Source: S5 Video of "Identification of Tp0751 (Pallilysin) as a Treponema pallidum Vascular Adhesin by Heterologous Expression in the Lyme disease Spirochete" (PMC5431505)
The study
The syphilis spirochete Treponema pallidum cannot be cultured continuously, so the authors express its surface protein Tp0751 in a non-infectious, adhesion-attenuated strain of the Lyme disease spirochete Borrelia burgdorferi. They test what the protein does to bacterial behaviour at vessel surfaces, in flow chambers lined with human endothelial cells and in live mice. Comparison strains are the attenuated parent, the parent expressing the B. burgdorferi adhesin BBK32, and an infectious strain.

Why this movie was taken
It is one of three representative intravital confocal movies (S4 to S6) of postcapillary venules in the flank skin of anaesthetised C57BL/6 mice, 5 to 20 min after tail-vein injection of bacteria. The file does not say which strain is shown. Bacteria express GFP (green; yellow where it overlaps red). Red is 2 MDa Texas Red dextran injected into the blood. Single panel; the printed clock runs from 0 to about 2 min 1.6 s, about 15 frames per second. Scale bar 25 µm.

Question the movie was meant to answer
How do the injected bacteria behave inside the venule under blood flow, and do they interact with the vessel wall, how often and for how long?

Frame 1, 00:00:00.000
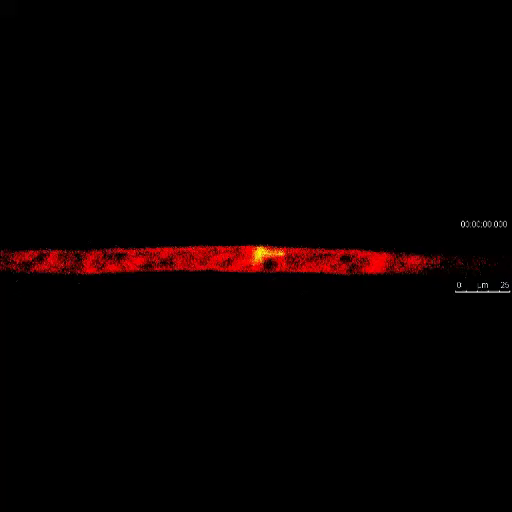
The system is a postcapillary venule in mouse skin, a thin endothelial tube where slow flow and low shear let circulating cells touch the wall. The 2 MDa dextran is too large to cross intact endothelium readily, so it marks the plasma. Here it fills a lumen about 12 µm wide with sharp edges and no evident leak, so the barrier looks intact. Blood cells exclude dextran and probably account for the dark patches, including a round one roughly the size of an erythrocyte in mid-vessel. At the far end the signal fades, most likely because the venule leaves the focal plane.

Borrelia are long, thin, flexible spirochetes with periplasmic flagella. In other work, adhesins such as BBK32 let them form brief, catch-bond-like tethers to endothelium under shear, which can slow them and precede stationary adhesion. The experiment asks whether Tp0751 gives an attenuated strain such contacts, though the strain here is unidentified.

At time zero, GFP marks at least one bacterium beside one wall, next to that blood cell. Its signal spans roughly 13 µm, a plausible spirochete length, with a broad bright end and a thin extension along the vessel. It could be tethered by one end or simply passing; a single frame cannot separate these, nor show flow direction.

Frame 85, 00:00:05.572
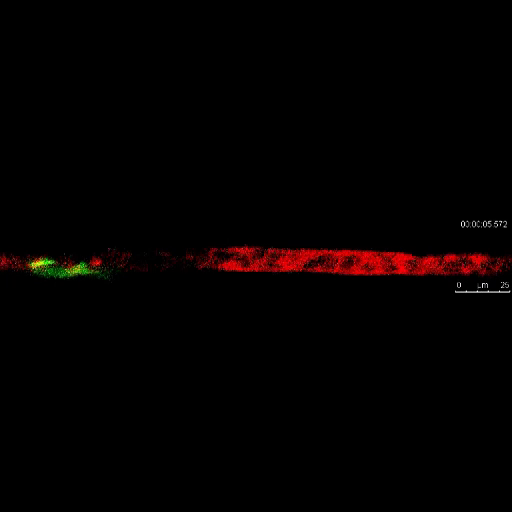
Blood flow is carrying spirochetes through the venule in quick succession, and one of them is slowed briefly at the wall. The bacterium beside the wall at time zero is some 70 µm farther along within 0.27 s, about 270 µm/s, so it was passing rather than tethered. Its path gives the flow direction: from the fading far end toward the opposite end.

A better contact follows. At 2.7 s a bacterium has its bright, trailing end at the same wall and a fainter body slanting downstream into the lumen. By 2.9 s it has moved about 34 µm, yet over the next 0.27 s it advances only some 7 µm, roughly 30 µm/s, and it is gone by 3.5 s. A tether lasting a few tenths of a second would do this; near-wall drag alone would need to be unusually strong. Between 4.3 and 5.1 s another cell slides along the opposite wall at about 100-155 µm/s.

Now a train of GFP strands, up to 50 µm long at 5.1 s and so probably several cells, leaves at about 200 µm/s.

Plasma signal is nearly absent just behind these strands, probably because blood cells are crowded there. The far end brightened before they entered, so the tissue has also shifted in focus. No leak is evident.

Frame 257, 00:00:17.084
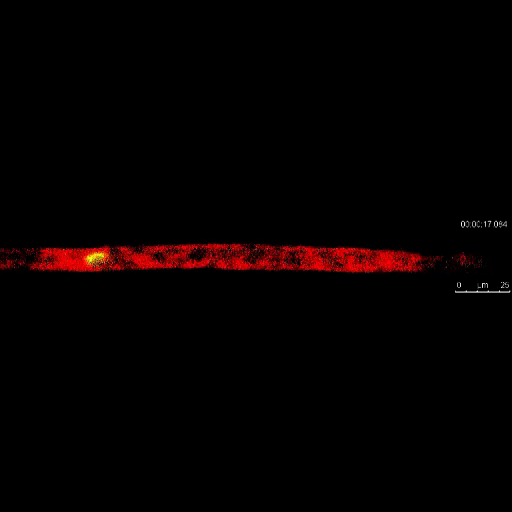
The venule delivers spirochetes singly, in pairs and as lumen-filling masses, and none is held at the endothelium. The strands seen at 5.6 s are gone by 5.9 s. At 9.1 s two cells cross in mid-stream at about 250 µm/s.

The flat, sharply outlined cell along the endothelium at 11.2 s, about 15 µm long, might suggest slowing, but it lies some 50 µm farther along the same wall 0.27 s later. It apparently covers another 34 µm in the next 0.27 s, so it skims the wall at about 200 and then 130 µm/s without a lasting tether. Lying flat on endothelium is therefore no evidence of holding.

A spirochete mass then sweeps through at roughly 260-270 µm/s, apparently loses speed to some 70 µm/s for one brief stretch as it merges or reshapes near the wall, and leaves by 12.8 s. Another branched mass follows at 12.8-13.1 s, close to 300 µm/s. After 14.4 s the vessel is empty for about 2 s.

The compact bacterium now in the plasma has come from upstream at about 300 µm/s, so it is carried freely.

Plasma has refilled the formerly dark stretch while the opposite end fades, favouring tissue tilt through focus over blocked flow. The lumen edges remain sharp, with no evident leak.

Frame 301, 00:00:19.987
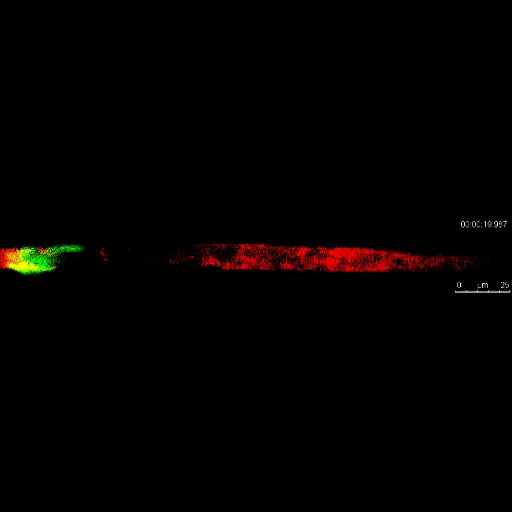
Blood flow has just carried a lumen-filling mass of spirochetes through the venule, with no stop at the wall. After about a second without visible bacteria, a single cell skims one wall and a compact GFP spot travels beneath it. The wall-side cell apparently covers less distance than the spot, as slower flow near endothelium would predict even without a tether.

The mass follows, roughly 35 µm long, with a strand trailing along the wall. It moves at about 200 µm/s from the far, fading end toward the opposite end, the same direction as earlier cells.

Plasma ahead of it is uniform and almost free of blood-cell shadows, while a dark stretch of some 50 µm behind it travels with it. A slow, plug-like object would do this, with erythrocytes queuing behind. It is probably a bacterial aggregate, or spirochetes bound to an unlabelled leukocyte.

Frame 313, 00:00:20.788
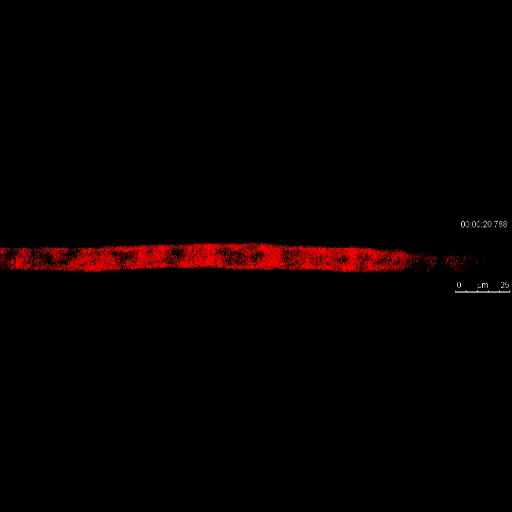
The spirochete mass has been swept out of view without leaving a visible bacterium on the endothelium. Its wall-side strand leaves with it within about 0.3 s, so any tether there was too short or weak to hold against flow.

The plasma-poor stretch follows downstream. Its ragged trailing edge advances about 70 µm in half a second, and by 20.8 s dextran-filled plasma has reached the downstream limit of view. Plasma now surrounds separate dark shadows, most likely individual erythrocytes. This supports a train of packed blood cells behind the slow plug, with normal spacing returning once it passes.

The mass's GFP had extended about 2 µm beyond the plasma outline on one side, where the lumen edge is now straight. The plug may have briefly pushed the compliant wall outward, although out-of-focus glow from so bright an object could look similar. No leak or lasting narrowing is evident, so its passage did no visible harm to the barrier.

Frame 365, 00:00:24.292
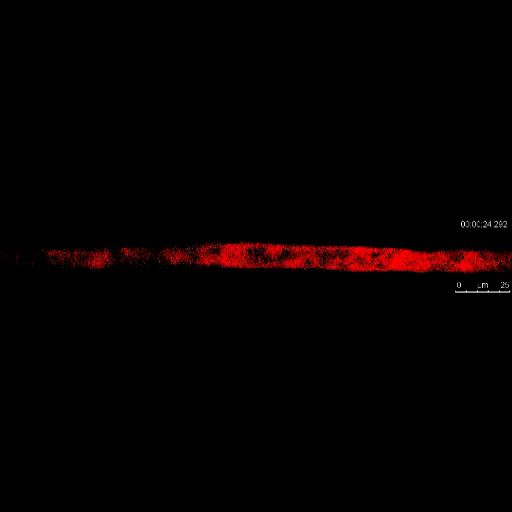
The venule keeps carrying spirochetes past its endothelium, and one of them is slowed sharply when it comes to lie on the wall. A cell about 18 µm long crosses the lumen obliquely at 21.4 s at about 200 µm/s, bends across the stream at 21.6 s, and lies flat against the wall at 21.9 s. In the next 0.27 s it advances only some 8 µm, about 30 µm/s, then tilts off the wall and leaves at about 95 µm/s. Erythrocyte shadows stay spaced around it, so a blocked lumen does not explain the pause. Near-wall drag slows any cell, but a drop and recovery this abrupt better fits a tether of a few tenths of a second.

At 22.7 s a ring of GFP about 7 µm across enters, probably a coiled bacterium or one wrapped around a blood cell. It becomes a clump leading in the lumen while a strand about 25 µm long trails along the opposite wall. The group keeps moving at roughly 195 µm/s and is gone by 23.8 s, so the wall-side strand did not anchor it.

At 24.3 s the upstream venule brightens as the downstream stretch dims together, not as a travelling front. Tissue tilt through focus, perhaps from breathing, explains that better than packed blood cells.

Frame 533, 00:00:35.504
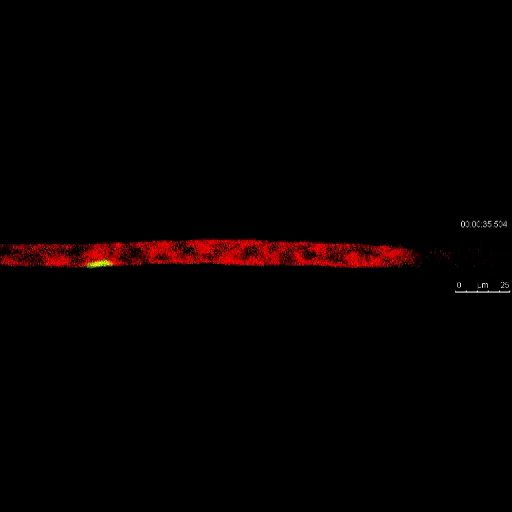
The venule now shows a spirochete dragging along its endothelium, slowly but without stopping. The compact cell near one wall at 33.6 s enters at about 250 µm/s, reaches the wall by 33.9 s and brakes stepwise to about 15 µm/s by 34.7 s. Still lying along the wall, it creeps on at 35-40 µm/s and is here now. It covers about 37 µm in 1.3 s, near 28 µm/s, while a second bacterium overtakes it in the lumen at close to 300 µm/s. Flow therefore had not slowed. In other work with infectious B. burgdorferi, taking 3-20 s per 100 µm of venule wall is called a long-drag interaction [PMC2408724]; this cell keeps that pace over a shorter distance. Adhesive bonds forming and breaking along its body are the likely cause, though the movie cannot name the adhesin.

Earlier contacts are weaker. A branched bacterium or pair at 24.6-25.4 s moves at 200-300 µm/s with clear plasma ahead and a plasma-poor stretch behind, repeating the plug pattern. The wavy cell along the wall at 28.0 s has moved roughly 70 µm by 28.3 s, so it was not slowed there. No bacteria appear from about 29 to 33 s, although the dim stretches could hide some.

The upstream stretch has since faded as the downstream stretch filled in, favouring tissue tilt over blocked flow.

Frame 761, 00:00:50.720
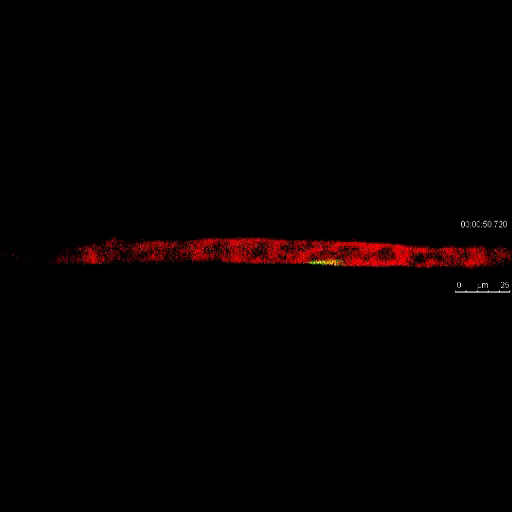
The dragging spirochete lets go, and flow returns to carrying bacteria past the endothelium without holding them. By 35.7 s the wall-side cell has tilted off the wall and sped up to about 60 µm/s, and it is gone by 36.0 s. Its slow passage thus lasted about 1.5 s.

A compact GFP mass that spans most of the lumen follows at 37.7-38.5 s, moving at about 225-290 µm/s with a fainter cell nearby. Erythrocyte shadows keep normal spacing on both sides, so it moves with the stream. It could be a bacterial clump, or spirochetes on an unlabelled leukocyte. A ring-shaped cell or pair crosses behind it at about 260 µm/s, probably coiled or wrapped around a blood cell.

Between 41.4 and 42.2 s a bacterium about 18 µm long lies flat along the opposite wall, at or just outside the plasma edge and probably within the dextran-excluding glycocalyx. It nevertheless travels about 110 µm at roughly 140 µm/s, half the mid-stream speed. Near-wall drag can explain that without a bond.

A bacterium with clear plasma ahead and crowded blood cells behind passes at 44.6-44.9 s, after which none is visible until now. The cell now along the plasma edge was absent in a view 0.27 s earlier, so it has only just arrived. The downstream stretch has dimmed as the upstream stretch filled in, again favouring tissue tilt.

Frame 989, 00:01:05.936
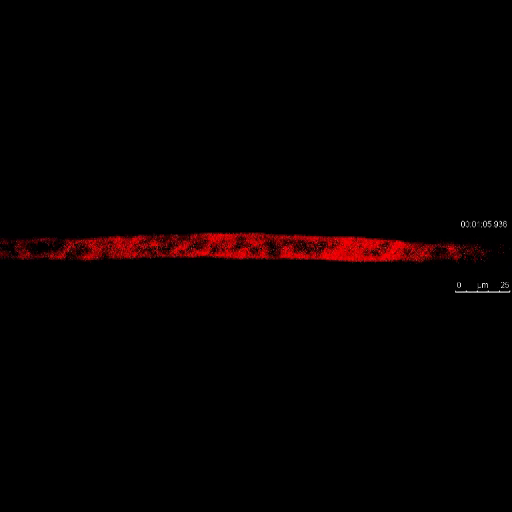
Blood flow delivers several spirochetes that touch or skim the endothelium, then leaves it visibly bare. The wall-side bacterium at 50.7 s has moved about 38 µm along the same wall 0.27 s later, roughly 140 µm/s, as near-wall drag would allow. The strand about 24 µm long at 53.4 s is probably two cells, since two separate cells approach in the preceding view; they move on at about 170-195 µm/s. A V-shaped mass at 55.8 s, one folded bacterium or two, crosses at 250-290 µm/s. The curved cell with its upstream end at the wall at 58.2 s has moved about 62 µm by 58.5 s, so that end was not tethered.

A compact cell gives a less certain contact. It slows from about 230 µm/s to 75 µm/s as it reaches the wall beside a small plasma-filled pocket, perhaps a branch opening, about 45 µm from the downstream limit of view. It then appears to advance only some 4 µm between 58.5 and 58.7 s. Tissue shifts and dims in that view, so the pause could be overstated. It is gone by 59.0 s.

Only a few cells follow, near 63.0 and 64.9 s, and none is visible now. A plasma-poor stretch at 63.5 s has refilled, so flow is not blocked. The lumen edges stay sharp, with no evident leak.

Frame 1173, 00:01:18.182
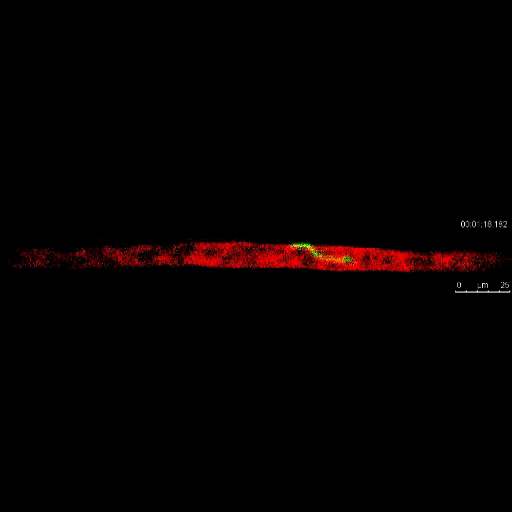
The venule delivers another run of spirochetes, and flow bends and packs them as it carries them along. J-shaped, bent and straight cells between 67.8 and 72.1 s travel mostly at 120-260 µm/s. One that skims the wall from 70.2 to 70.8 s still exceeds 200 µm/s, so touching the wall does not by itself slow a cell.

Three masses then pass. Each has clear plasma ahead and a cell-crowded, plasma-poor stretch behind, repeating the pattern at 20 s: a clump at 72.4-72.9 s, a hairpin at 74.2-74.5 s and a larger clump at 74.8-75.3 s, all at about 120-250 µm/s. The hairpin, one folded bacterium or two, nearly fills the lumen. Its fold faces downstream and its arms trail along the slower margins, as a parabolic flow profile would produce. Aggregates, or spirochetes on unlabelled leukocytes, could act as the slow leading object. Wavy cells about 20-25 µm long follow along one wall at 125-180 µm/s. No GFP is visible from 75.6 to 77.7 s, so nothing was held at an in-focus site.

Now a strand about 30 µm long, possibly two cells, has its downstream end flat against the plasma edge, perhaps within the dextran-excluding glycocalyx. Its upstream part hangs in the lumen. It was just entering view 0.27 s earlier, so this end is travelling along the wall and is not yet held.

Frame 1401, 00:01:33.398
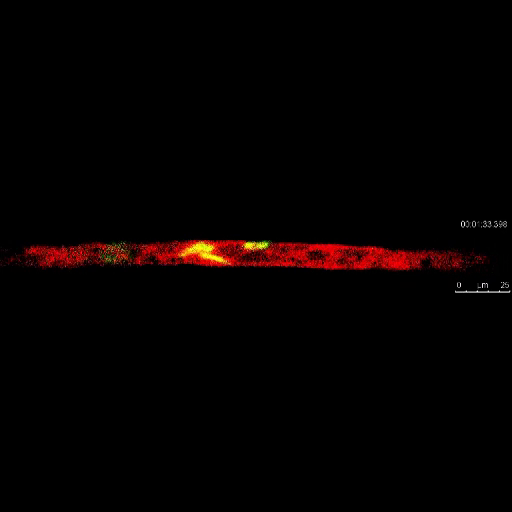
The venule wall now holds a spirochete by one end, the clearest tether so far. The long strand from 78.2 s travels at 160-190 µm/s until 78.8 s, when its leading end reaches the wall at the small plasma-filled pocket. By 79.0 s that end is still there while the rest of the body has swung past and trails downstream, as flow does to a cell anchored at its front. The anchored end stays within a few micrometres until 79.6 s, about 0.8 s in all, while less of the trailing body remains visible; the cell is gone by 79.8 s. It could have detached or left the focal plane. A second wall-side cell passes the same site at 80.1 s without stopping, so the site does not trap every cell. The pocket's shape could snag a cell or slow local flow, so an adhesive bond is likely but not proven.

Other contacts are brief. The compact cell on the same wall at 83.3 s and the cell at 88.4 s both keep skimming along, at about 95-180 and 120-175 µm/s.

A mass at 89.7-90.5 s moves at 200-290 µm/s with clear plasma ahead and a long plasma-poor stretch behind, another plug-like passage.

Now two crossed or one folded spirochete spans the lumen at about 270 µm/s, with a wall-side cell upstream and a diffuse one downstream. Erythrocyte shadows stay spaced around them.

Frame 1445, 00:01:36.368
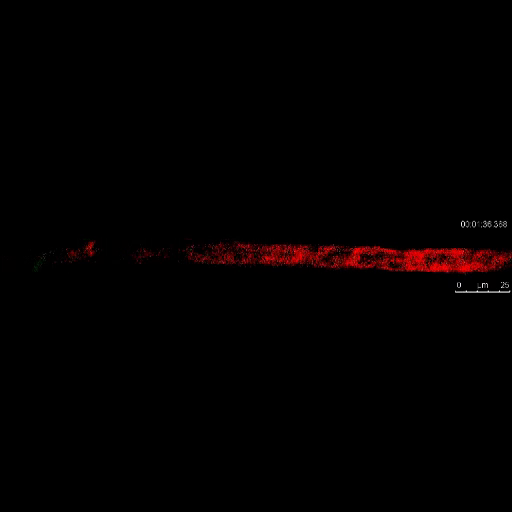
The venule clears one group of spirochetes and then passes another, whose cells skim the endothelium without settling. The crossed mass has nearly left by 93.7 s. At 94.0 s a strand about 25 µm long lies with its downstream part flat on the wall and its upstream part in the lumen, and it is about 84 µm farther along 0.5 s later. It averages about 160 µm/s, near the earlier lumen-filling mass's 200 µm/s, so lying along a wall does not by itself show slowing.

A second cell, about 15-18 µm long, runs along the same wall more slowly. It moves at about 95 µm/s from 95.3 to 95.6 s and 60 µm/s in the next step, first arched and then flatter, before speeding up to about 140 µm/s and reaching the small wall pocket at 96.1 s. Near-wall drag or a brief, weak tether could explain the dip. Its move along the wall at 96.1 s shows it was not held at its last flat position.

Now only faint GFP remains far downstream, perhaps that cell leaving. Plasma signal has dimmed there and filled in upstream, favouring tissue tilt, so its departure from the pocket cannot be timed closely.

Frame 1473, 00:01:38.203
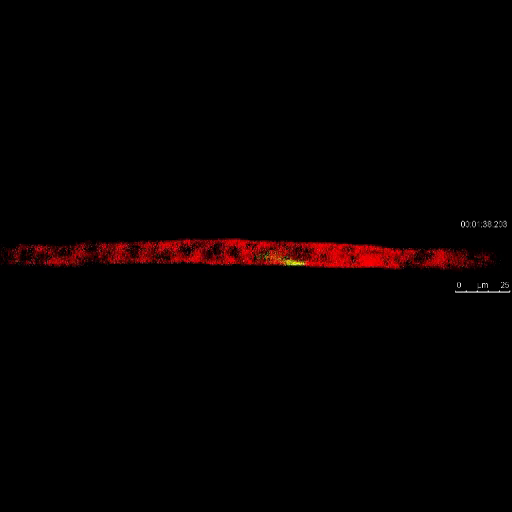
The venule now offers a direct comparison between fast mid-stream carriage and slower travel along the endothelium. A compact bacterium in the lumen covers about 170 µm between 96.7 and 97.2 s, with a faint view of it midway, averaging over 300 µm/s if it is one cell. The lumen-filling mass at 20 s was therefore slower than the fastest flow here.

A longer spirochete, about 21 µm, enters at 97.7 s. Its downstream end projects into the lumen while its upstream end lies against the wall, a posture it still holds now. It slows from roughly 240 µm/s on entry to about 150 µm/s along the wall. Near-wall drag at the trailing end, a weak friction-like contact or pulsatile flow could each cause this modest change. The wall-side end keeps advancing, so it is not held at a fixed site, and the trailing posture alone is not a sign of anchoring.

The faint downstream cell had also moved on by 96.7 s. Plasma now fills that stretch, showing no retained bacteria, flow blockage or evident leak.

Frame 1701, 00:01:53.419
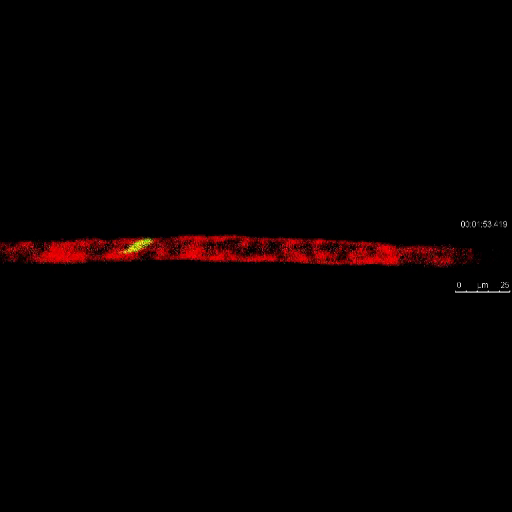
The venule wall again holds a spirochete by its upstream end, and releases it within a second. Several bent cells reach the small wall pocket between 99.6 and 99.9 s. A strand about 25 µm long then lies straight along the wall with its upstream end at the pocket and its body pointing downstream, unchanged in position from 100.1 to 100.4 s. By 100.7 s it has moved about 21 µm on, and it is gone by 100.9 s. Cells earlier in this interval moved at 55-185 µm/s, so flow should have carried an unattached strand away. This is a second hold at that site; adhesion, a snag on the pocket, or both could cause it.

Most other wall-side cells keep going. Those at 102.8-103.3 s travel at 75-200 µm/s. Two cells hug opposite walls together from 104.7 to 105.2 s, mostly at 100-210 µm/s, and the flat cell at 108.4 s was moving above 200 µm/s. A round, bright mass at 106.8-107.6 s crosses at about 250-275 µm/s, probably a clump or spirochetes on a blood cell.

The roughly 15 µm cell now slanting from one wall was a loop in mid-lumen 0.27 s earlier and has come some 75 µm, so it is tumbling past rather than tethered.

The downstream plasma dimmed, then refilled, while spaced erythrocyte shadows persisted, again favouring tissue tilt.

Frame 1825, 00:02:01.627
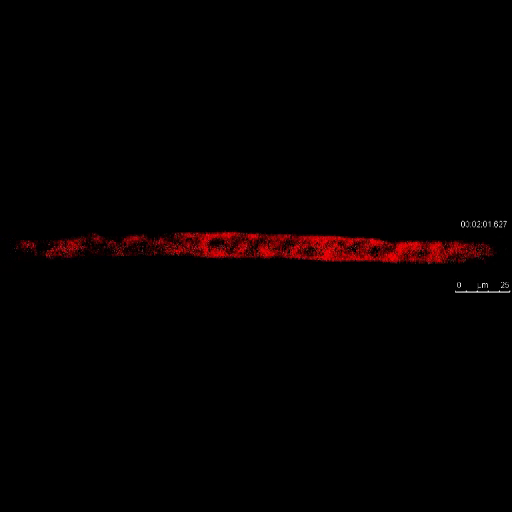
The venule ends the movie still carrying spirochetes past an endothelium that shows no retained cells. The slanted bacterium leaves at about 210 µm/s by 113.8 s. The one along the opposite wall at 114.8 s is a new arrival, which enters at 114.0 s and skims that wall at about 200 µm/s, then 130 µm/s.

Two masses follow. At 117.0 s a folded group of spirochetes spans most of the lumen with its arms trailing upstream, as parabolic flow would produce. It moves above 300 µm/s, slows to roughly 100 µm/s for one short stretch as it folds further, and is gone by 117.8 s. A ring about 7 µm across, probably a coiled bacterium or one wrapped around a blood cell, crosses at 119.4-119.9 s at about 175-215 µm/s. At 120.7 s a larger mass, about 32 µm long, sweeps through at over 300 µm/s, with uniform plasma ahead and a plasma-poor stretch behind, and leaves by 121.2 s. Its site refills at once, so it neither adhered nor blocked flow.

No bacterium is visible now. Downstream dimming, probably from tissue tilt, could hide one there. Across two minutes, most cells pass in about a second, a few drag or hang on the wall for up to about 1.5 s, and no leak is evident. The strain remains unidentified.

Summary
In this postcapillary venule, plasma and blood cells stream at roughly 250 µm/s in mid-lumen through an endothelial tube about 12 µm wide, and slower flow near the wall lets spirochetes touch it. The 2 MDa dextran stays within sharp edges, so no leak is evident. About 90 GFP objects, single cells or clumps, cross in two minutes; typical steps are near 190 µm/s. A few cells slow sharply at the wall. One advances only about 7 µm between 2.9 and 3.2 s, and another about 8 µm between 21.9 and 22.2 s. From 34.1 to 35.5 s a bacterium drags along the wall at about 28 µm/s while another overtakes it, and it lets go at 35.7 s. At 78.8-79.6 s a strand hangs from one end beside a small wall pocket, and at 100.1-100.4 s another holds there. Lumen-filling masses pass at 20.0, 74.8 and 120.7 s, among others. The movie ends at 121.6 s with no visible bacteria. Dimming at either end probably reflects tissue tilt and could hide some cells.

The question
Flow carries most bacteria through within about a second. Many skim or lie along the wall at roughly 75-200 µm/s, which near-wall drag can explain. I found five clear slow contacts in two minutes, lasting from about 0.3 to 1.5 s; views 0.27 s apart would miss shorter ones. Their speeds, about 30 µm/s or less, fall within or near the transient and dragging interactions described for infectious B. burgdorferi [PMC2408724]. The drag at 34 s is the best evidence of adhesion, because the surrounding flow did not slow. I saw no stationary adhesion. That absence is meaningful: a companion movie, S6, shows bacteria staying near one site for tens of seconds, while another, S4, shows only a few bacteria passing and none held. Strains are not labelled in the files and bacterial numbers differ, so the movie cannot show what Tp0751 does.

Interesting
First, masses at 20.0, 24.8, 72.4, 74.2, 74.8, 90.0 and 120.7 s have clear plasma ahead and crowded blood cells behind. They may be bacterial aggregates or spirochetes bound to leukocytes, which could affect clearance. I am confident of the repeated pattern, unsure of the carrier. Labelling leukocytes (CD45, Ly6G) and platelets would test this.

Second, the two clearest holds, at 79 and 100 s, occur at the same small wall pocket, and the cell that slowed at 3 s did so nearby. A branch opening or ridge could snag cells or slow local flow, or an endothelial junction there could offer ligand. Confidence is moderate, since other cells pass without stopping. Junction labelling (PECAM-1), flow mapping and a non-adhesive strain in the same vessel would separate geometry from adhesion.

Third, spirochetes fold into hairpins and rings about 7 µm across, as at 22.7, 74.2 and 119.4 s. Parabolic flow may bend them, or they may wrap around blood cells, changing how much surface meets endothelium. Confidence is moderate, since two cells could mimic one. Faster volumetric imaging, including of non-motile mutants and labelled blood cells, would test it. Arrivals look bursty, but their counts in 1-4 s windows fit random arrival, so no pulsed release upstream is needed.

